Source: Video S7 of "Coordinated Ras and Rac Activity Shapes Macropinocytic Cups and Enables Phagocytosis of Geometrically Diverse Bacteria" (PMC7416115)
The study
The authors ask how the amoeba Dictyostelium discoideum organises the cup-shaped protrusions it uses to engulf fluid (macropinocytosis) and particles (phagocytosis). They study RGBARG, a protein with RCC1, RhoGEF, BAR and RasGAP domains, and compare it with another RasGAP, NF1 (neurofibromin).

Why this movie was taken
To compare active Ras over time in living cells with and without each protein. Three panels, left to right: DDB (DdB, the non-axenic wild-type parent), NF1- (NF1 knockout in DdB) and RGBARG- (RGBARG knockout in DdB). All cells express GFP-RBD, the Ras-binding domain of Raf1 fused to GFP, shown in grey; it is brighter where active Ras gathers. DdB-derived cells were moved from bacteria to HL5 medium with 20% serum 24 h before experiments. Each frame is an Airyscan confocal maximum intensity projection. The printed clock runs from 0 to 496 s over 249 frames, so about 2 s apart. Scale bar 10 µm.

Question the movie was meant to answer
How do the shape, size and behaviour over time of active Ras regions, and any vesicles formed from them, compare between the three strains?

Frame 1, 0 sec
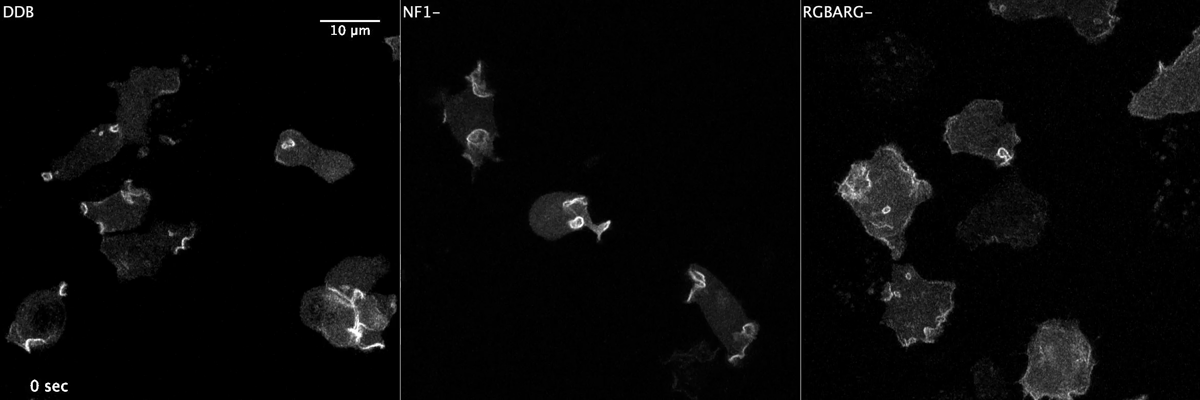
Dictyostelium amoebae drink by raising cup-shaped ruffles that close into macropinosomes. In the usual model, a patch of active Ras, with the lipid PIP3, marks the cup interior while actin polymerises around its border to push up the rim. RasGAPs such as NF1 and RGBARG switch Ras off, and RGBARG's RhoGEF domain could link that limit to Rac-driven protrusion at the rim. GFP-RBD moves from cytosol to membrane wherever Ras is active, so removing each protein tests how it shapes these domains.

All three strains already have active Ras, organised differently. DdB cells concentrate it in a few short arcs and small rings, leaving most of their membrane weak; brighter signal also gathers in a cluster of touching cells. The three clear NF1- cells carry larger, strongly curved domains several micrometres wide, often at both ends, as expected for broad cups. RGBARG- cells spread active Ras thinly along much of their margin, with several ruffles at once and rings about 1–2 µm across. Those rings could be newly sealed vesicles or small open cups, since a projection hides depth; only their later behaviour can tell. One frame also cannot show whether any domain is growing, and reporter levels differ between cells.

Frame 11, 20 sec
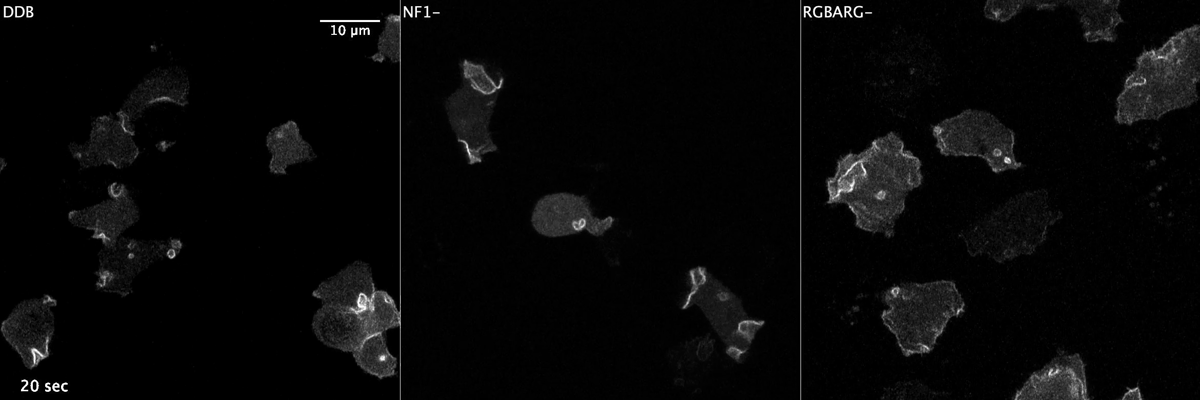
Active Ras domains are being turned over within seconds in all three strains, and some resolve into small rings. In DdB, a folded margin domain becomes two rings by 10 s that persist to 20 s, while the isolated cell's ring shrinks to a spot and fades by about 15 s. NF1- cells vary. The upper cell's front opens into an elongated cup some 6–7 µm long and 3 µm wide as its rear ring shrinks and fades, and the lower cell keeps domains at both ends, but the middle cell switches off its broad front domain within about 10 s without forming a ring and keeps only a compact ring pair. Losing NF1 therefore does not make every wide domain persist.

RGBARG- cells still patch their margins, yet a looped domain in the upper cell gives two rings, and an edge fold in the lower cell narrows to a ring about 1 µm wide. These look like small macropinosomes closing, although fluid uptake is not labelled.

Other RGBARG- rings, including two in the lower cell, fade within roughly 6–10 s. If sealed, they lost active Ras without RGBARG, probably through other RasGAPs; cup collapse or movement out of the imaged depth would look similar.

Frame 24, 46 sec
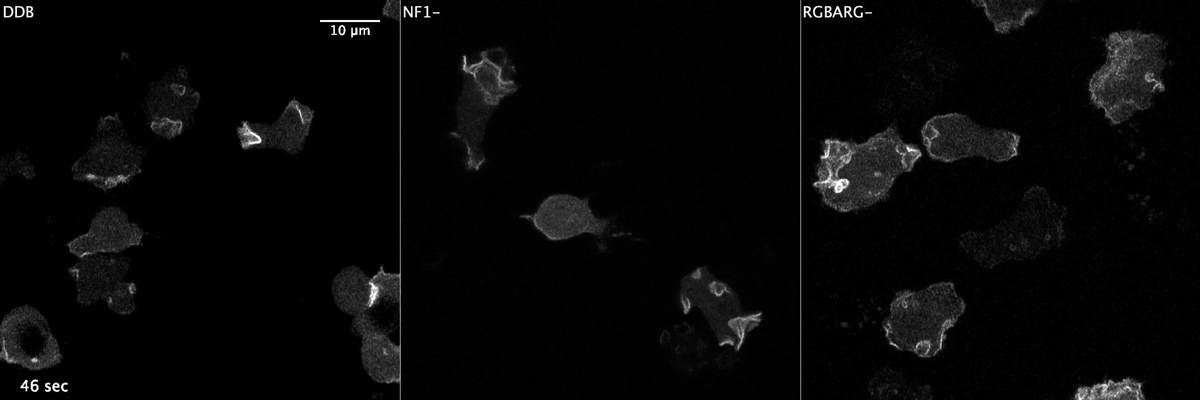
All three strains switch active Ras off on small rings at similar speed, but differ in the domains they build. The DdB pair from 10 s is gone by 38 s. The paired signal in the middle NF1- cell fades by about 40 s, leaving that cell almost without active Ras at its membrane, and the upper-middle RGBARG- cell loses both rings by about 38 s. If these are sealed vesicles, neither GAP alone is essential for clearing Ras, though cup collapse is not excluded.

DdB cells also start domains quickly. The isolated cell, nearly blank at 24 s, has strong domains at opposite ends by 40 s and stretches between them, probably because each drives its own protrusion. The other two NF1- cells hold broad domains longer: the upper cell's front stays open and folds further, while the lower cell keeps both ends active as one weakens and grows a new rounded domain between them from about 20 s, probably an open cup enlarging.

RGBARG- domains keep reshaping and breaking up. The right-hand cell's long crescent curls into a hook by 42 s, then a loop of roughly 1–2 µm by 46 s, while the large left cell's fold crumples into bright loops. Without RGBARG, cells may fail to hold one organised cup border.

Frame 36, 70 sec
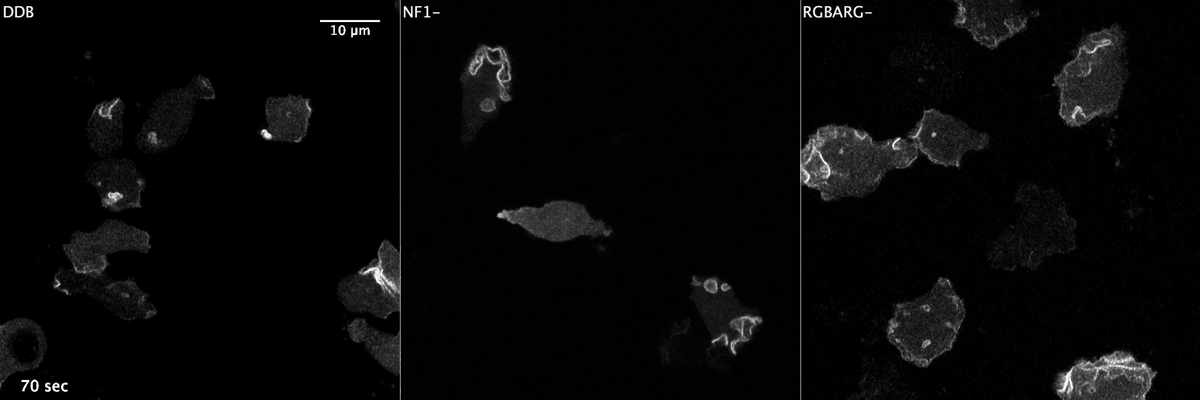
Broad NF1- domains are now giving rise to larger rings. In the upper cell, a ring about 2.4 µm wide appears behind the front at 62 s and persists to 70 s, while the front stays active as a folded ribbon; part of the cup has probably sealed. The lower cell's rounded domain, growing since about 20 s, becomes a crisp closed ring about 2.5 µm across by 68 s as a fold beside it detaches. Its 50 s of active Ras probably spans an open, growing cup and only recently a vesicle, so ring lifetime alone does not measure Ras clearance. The middle cell stays nearly free of membrane Ras activity throughout, so without NF1 a cell can still rest between cups.

The isolated DdB cell loses its two-ended state. One domain folds into a compact loop by 54 s and shrinks to a bright knot, the other weakens, and the cell rounds up, perhaps as the competing protrusions retract.

RGBARG- domains relocate fast. The right-hand cell's loop fades by about 58 s while new folds form on its opposite side, so it probably collapsed or lost active Ras soon after closing. In the upper-middle cell, a looped domain gives a small ring, then a spot, as its tail-end domain switches off.

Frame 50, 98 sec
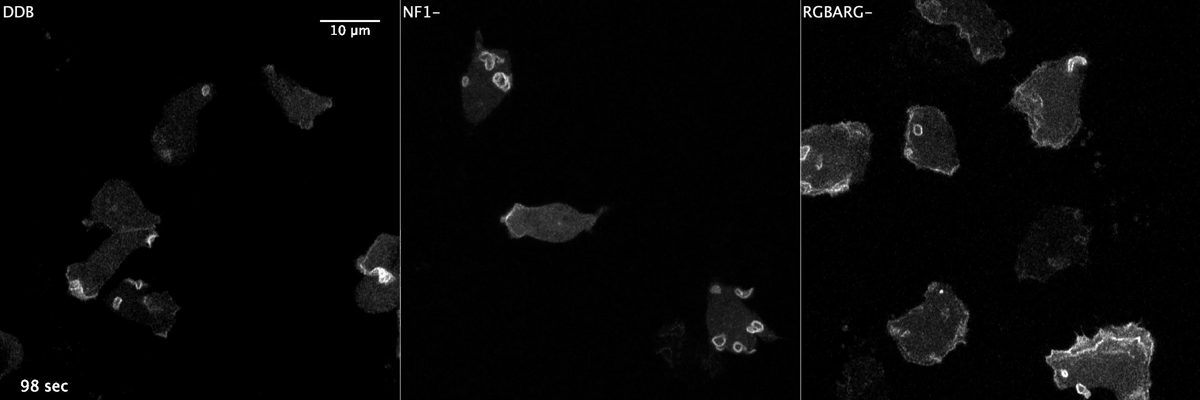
NF1- cells are now splitting their broad active Ras domains into several rings at once. In the upper cell, the front ribbon breaks from about 80 s into looped domains that tighten, while in the lower cell the folded end resolves into three rings roughly 2 µm across by 98 s. Several closures along one large cup would explain this, though some rings may still be open. The upper cell's older rear ring fades by about 88–94 s after roughly 26–32 s, and the lower cell's crisp ring dims to a weak patch by about 88–92 s, some 20 s after it looked closed, so Ras is switched off on these rings without NF1. The middle cell, quiet for about 50 s, restarts with a thin arc that brightens at one end by 98 s.

RGBARG- cells make smaller rings while much of the margin stays patched. The bottom-right cell keeps a long ruffle as two compact rings appear beside it, and the lower-left cell's ring shrinks over about 20 s to a bright spot, probably a shrinking vesicle or collapsing cup.

In DdB, the upper-left cell's fold becomes a small ring at 76 s, but the whole cell leaves the imaged depth by about 84 s, so the ring's loss says nothing about Ras. The isolated cell loses its bright knot and stretches again without a strong domain, so elongation does not require two strong Ras domains.

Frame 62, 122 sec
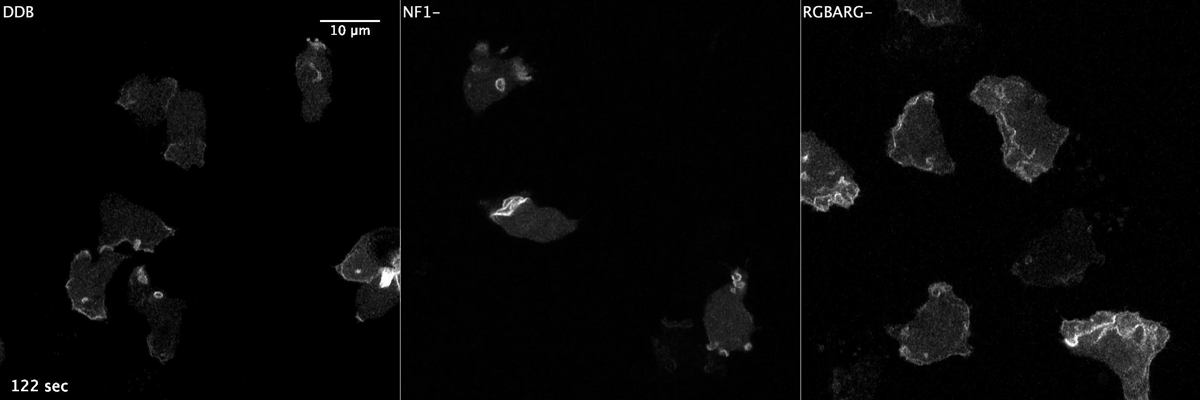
RGBARG- cells are now stretching active Ras into long ruffles that do not close. In the right-hand cell, folds along one side join by about 110 s into a wavy ridge over 10 µm long; by 122 s it is bending and breaking up without yielding a clear ring, while the opposite hook fades. Without RGBARG, Ras activity may spread too far along the membrane for one rim to encircle and close. Small rings still switch off: the upper-middle cell's goes by 110 s as its margin brightens into a continuous band.

NF1- cells keep Ras in fewer, discrete regions. The middle cell's single front domain intensifies and folds into stacked ribbons as its tail shortens, probably a large cup growing. The lower cell's three rings dim and shrink to small spots within 24 s, further evidence that Ras can be switched off without NF1.

DdB activity stays local and brief: the upper-middle cell's ring is gone by 102 s, and the upper-right cell gains small front spots and a curved domain by 122 s.

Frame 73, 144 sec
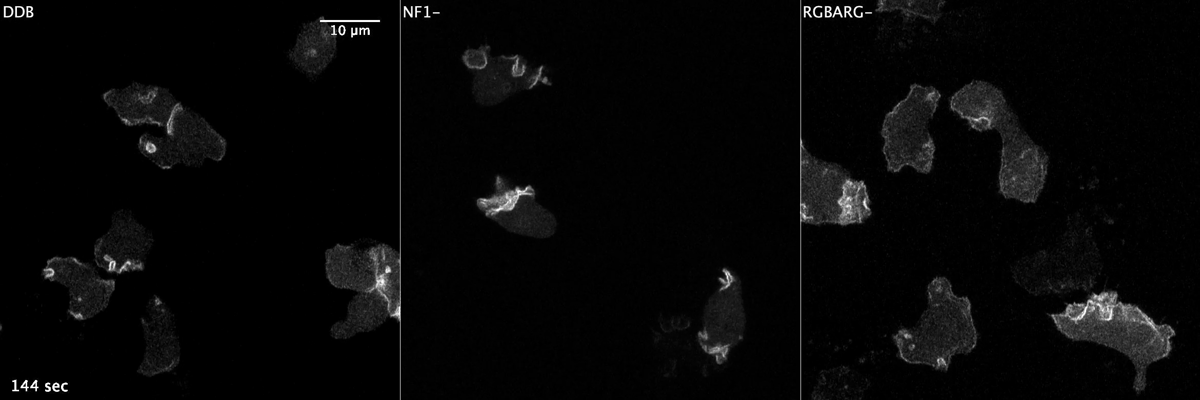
DdB and RGBARG- cells both complete what look like small closures here. In DdB, one cell of the upper pair starts a short margin arc by about 130 s, curves it into a cup by 136 s and rounds it into a ring by 140–144 s, a compact sequence expected when one rim encircles a single domain.

The bottom-right RGBARG- cell pinches the curled end of its long ruffle into a ring about 1 µm wide by 130 s, which moves inward, shrinks to a spot by 140 s and is gone by 144 s. This inward path favours a sealed vesicle that lost active Ras without RGBARG. The rest of the ruffle crumples into pleats, so probably only a small piece of a wide domain can close. The upper-right cell's broken ridge yields only one small, brief ring near its tip at about 132 s.

The middle NF1- cell's broad front stays active and refolds without resolving into a ring. The upper cell's older ring dims sharply at 132–136 s and is lost by about 144 s, while a neighbouring loop widens to roughly 4 µm, probably another large cup opening.

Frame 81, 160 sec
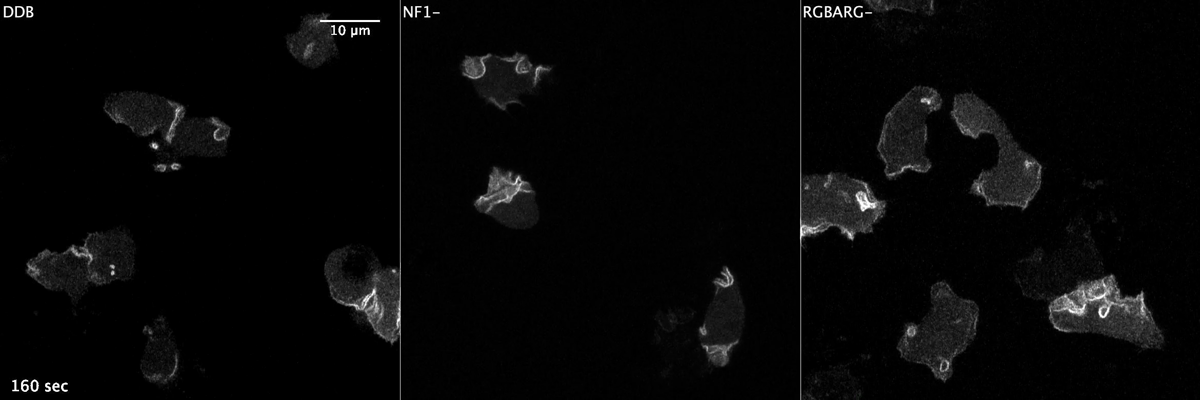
The bottom-right RGBARG- cell shows how a wide domain can still yield a small vesicle. One inward pleat of its ruffle deepens into a V by 150-154 s, and its sides meet in a ring 1.5-2 µm across by 158-160 s, while the rest stays active as neighbouring folds. This second closure from the same ruffle supports piecemeal pinching, probably because no single rim encloses the whole domain. The left cell's broad fold also compacts into bright loops, and the lower-left cell gains clear rings at two sites.

DdB cells turn small domains over faster: the ring that rounded up by 140-144 s shrinks to a spot by about 154 s. In the lower-left pair, two loops condense to spots, perhaps shrinking vesicles or collapsing cups. A new cup curves at the far end of the upper pair by 158-160 s.

NF1- cells keep their wide domains open. The middle cell's front has stayed active for about 60 s, and the upper cell carries two open loops, so large cups apparently take longer to close.

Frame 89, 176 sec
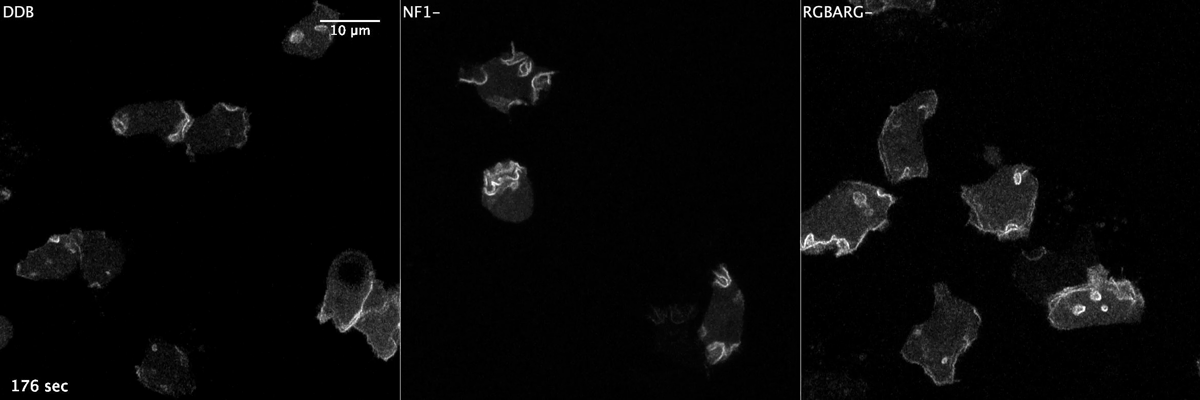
RGBARG- cells now clear the clutter of a wide domain by breaking it into several vesicle-like rings. In the bottom-right cell, the ring formed at 158-160 s shrinks to about 1 µm but stays lit, while neighbouring folds curl into two more by 174-176 s, leaving a weaker ruffle along one side. This further supports piecemeal closure, although wider domains can also give larger products: the left cell's fold tightens into an elongated ring about 2 by 3 µm, which stays bright to about 170 s and then dims sharply. Other RasGAPs probably switch Ras off there. In the dumbbell-shaped cell, a new side fold becomes a ring as its long arm retracts.

In DdB, the new cup in the upper pair becomes an oval ring by 166 s and is almost gone by 174 s, a single quick cycle.

NF1- cupping remains slower. The middle cell's front folds into tighter loops without a clear closure, while the upper cell's large loop opens outward as a hooked cup, so that loop was probably not a sealed vesicle.

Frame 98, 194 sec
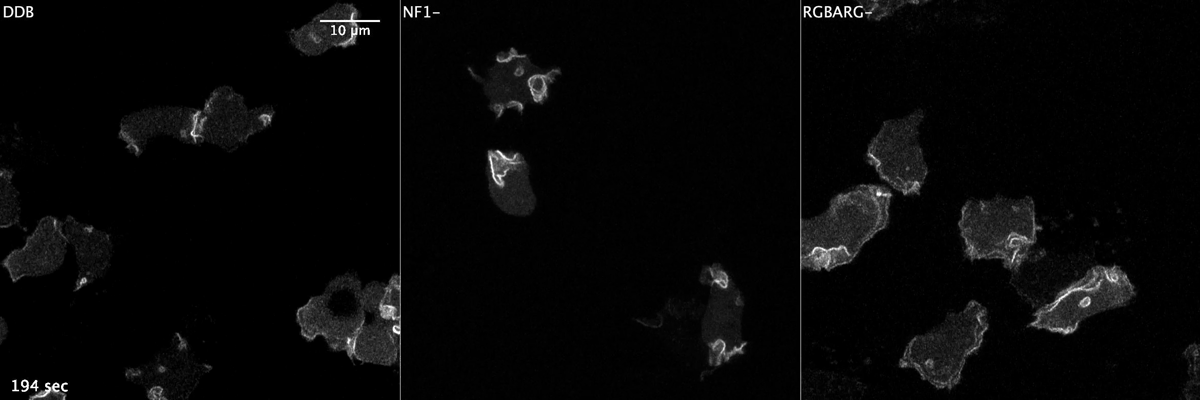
RGBARG- cells can complete a quick cup cycle when the domain is small. In the left cell, a small hook at one corner rounds into a ring about 1.4 µm across by 180 s, holds for several seconds, then shrinks to a bright knot by 192 s, as a small vesicle or collapsing cup would. The former dumbbell cell's oval ring shrinks and almost vanishes by 192 s. Two of the bottom-right cell's three rings also go, one by 182 s and one by 188 s, while the largest stays lit throughout. Ras switch-off therefore varies between rings in one cytoplasm, possibly reflecting vesicle age or size. That cell's ruffle meanwhile re-forms as a ridge running much of its length, so the excess domain persists.

The upper NF1- cell shows both fates of a large cup at once. Its hooked cup unrolls, retracts to a spike and dims by 194 s, so it was abandoned, while a fold on the opposite side draws into a loop about 3 µm wide and 4–5 µm long by 184–190 s, probably closing or nearly closed. The middle cell's front folds into a sharp V without sealing after more than 90 s.

DdB activity remains brief: the lower-left pair's ring at 180 s fades within several seconds.

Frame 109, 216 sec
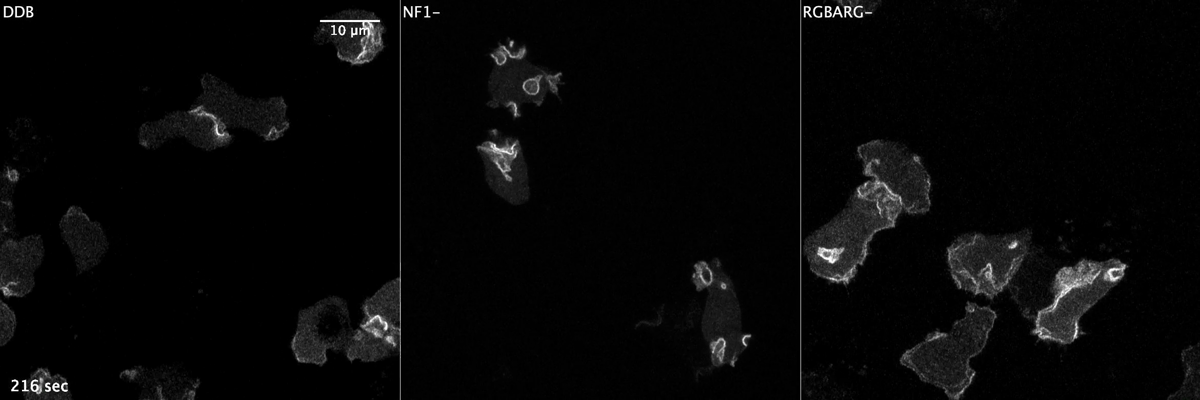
RGBARG- cells keep closing pieces of wide Ras domains. In the middle cell, a margin fold opens into a pocket by 202 s, flattens into an oval separate from the edge, then shrinks through a small ring to a bright spot by 216 s, probably a sealed vesicle shrinking. A new inward pleat deepens on the same margin meanwhile. The left cell's edge ruffle gathers into an angular loop 3–4 µm long, so larger closures remain possible. The bottom-right cell's long-lived ring finally fades around 208–216 s, after about 50 s; Ras switch-off can therefore be slow without RGBARG, but still occurs. That cell's ridge meanwhile spreads into a broad, Ras-active ruffle.

In NF1- cells, the upper cell's loop rounds into a smooth ring about 3 µm across, set in from the margin, which strengthens the case that it sealed. The lower cell's end domain opens into an oval ring, while the middle cell's front remains folded after nearly two minutes.

DdB cells can also build a wide front: the upper-right cell raises a folded Ras-active ruffle about 7 µm long from about 196 s. Elsewhere activity stays local, as the upper pair's contact folds merge into one curved ribbon and the lower-left pair loses its strong spots.

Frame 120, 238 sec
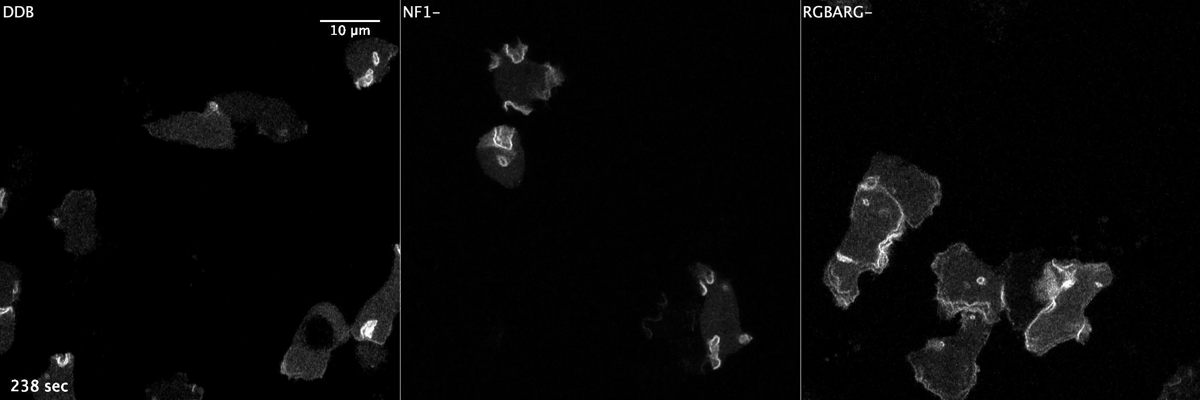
RGBARG- cells are turning pieces of wide Ras domains into vesicle-like rings with unequal Ras lifetimes. In the middle cell, the inward pleat splits by 224 s into two separate rings. The larger, about 2.5 µm long, fades almost completely by 234 s, while its 1 µm sibling stays lit to 238 s. Age or larger size therefore cannot simply explain persistence; local RasGAP recruitment or lingering Ras activation might. The left cell closes a small ring from a contact fold by 234 s, but keeps a long ruffle and flattens its angular loop into a wedge, so that loop may not have sealed.

In NF1- cells, the upper cell's round ring dims in place and is gone by 238 s, fitting a sealed vesicle losing Ras without NF1. The middle cell's long-lived front finally yields a separate ring but remains active as a cup, while the lower cell's oval reopens into a hook.

DdB cells also break wide domains into pieces: the upper-right cell's ruffle resolves into two elongated rings by 228–236 s while its margin clears. The upper pair's contact ribbon splits too, one end curling into a spot that vanishes by 234 s and the other into a small shrinking ring. Splitting is thus not special to RGBARG loss; what differs is how much active margin is left.

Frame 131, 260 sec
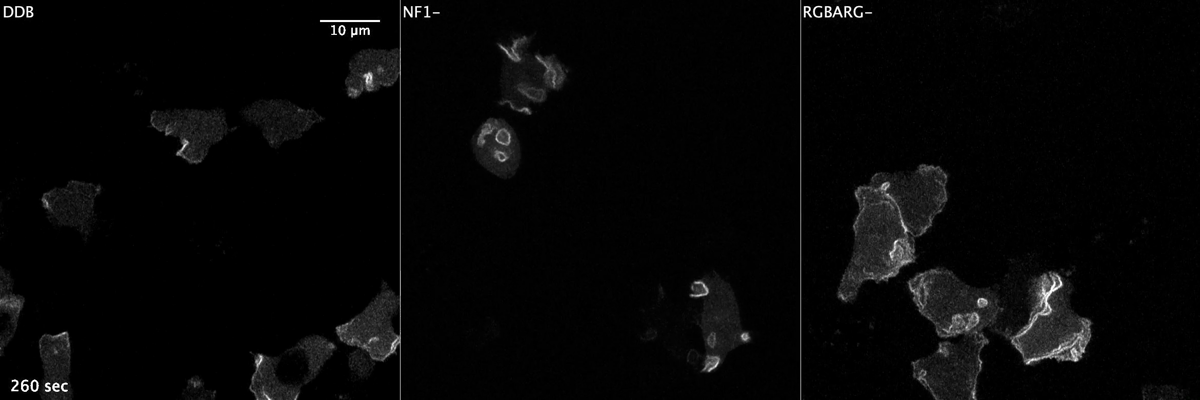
NF1- cells are finally turning long-lived cups into large, vesicle-like rings. The middle cell's front, active for about 150 s, rounds into a ring about 2.5 µm across by 252 s; by 260 s it lies inside the cell beside the smaller, older ring and most of the front margin has gone weak, so the domain was probably internalised. The lower cell's hook also curves into a closed outline by 260 s, although that may still be an open cup.

RGBARG- cells instead break one domain into many pieces. In the middle cell, a contact-side ridge moves inward by 248 s, buckles into a wavy ribbon, and splits by 260 s into one separate ring about 1.3 µm wide and a cluster of loops. Its earlier 1 µm ring fades by about 252 s. The left cell's wedge loses active Ras without forming a clear ring, as a failed cup would, while the bottom-right cell's ruffle lengthens along its edge.

In DdB, the upper pair separates and one cell starts a new local domain by 252 s. The lower-right cell's bright cluster detaches from its margin and shrinks to a weak internal crescent by 258–260 s, and one of the upper-right cell's two rings shrinks and fades, both as expected of vesicles losing Ras.

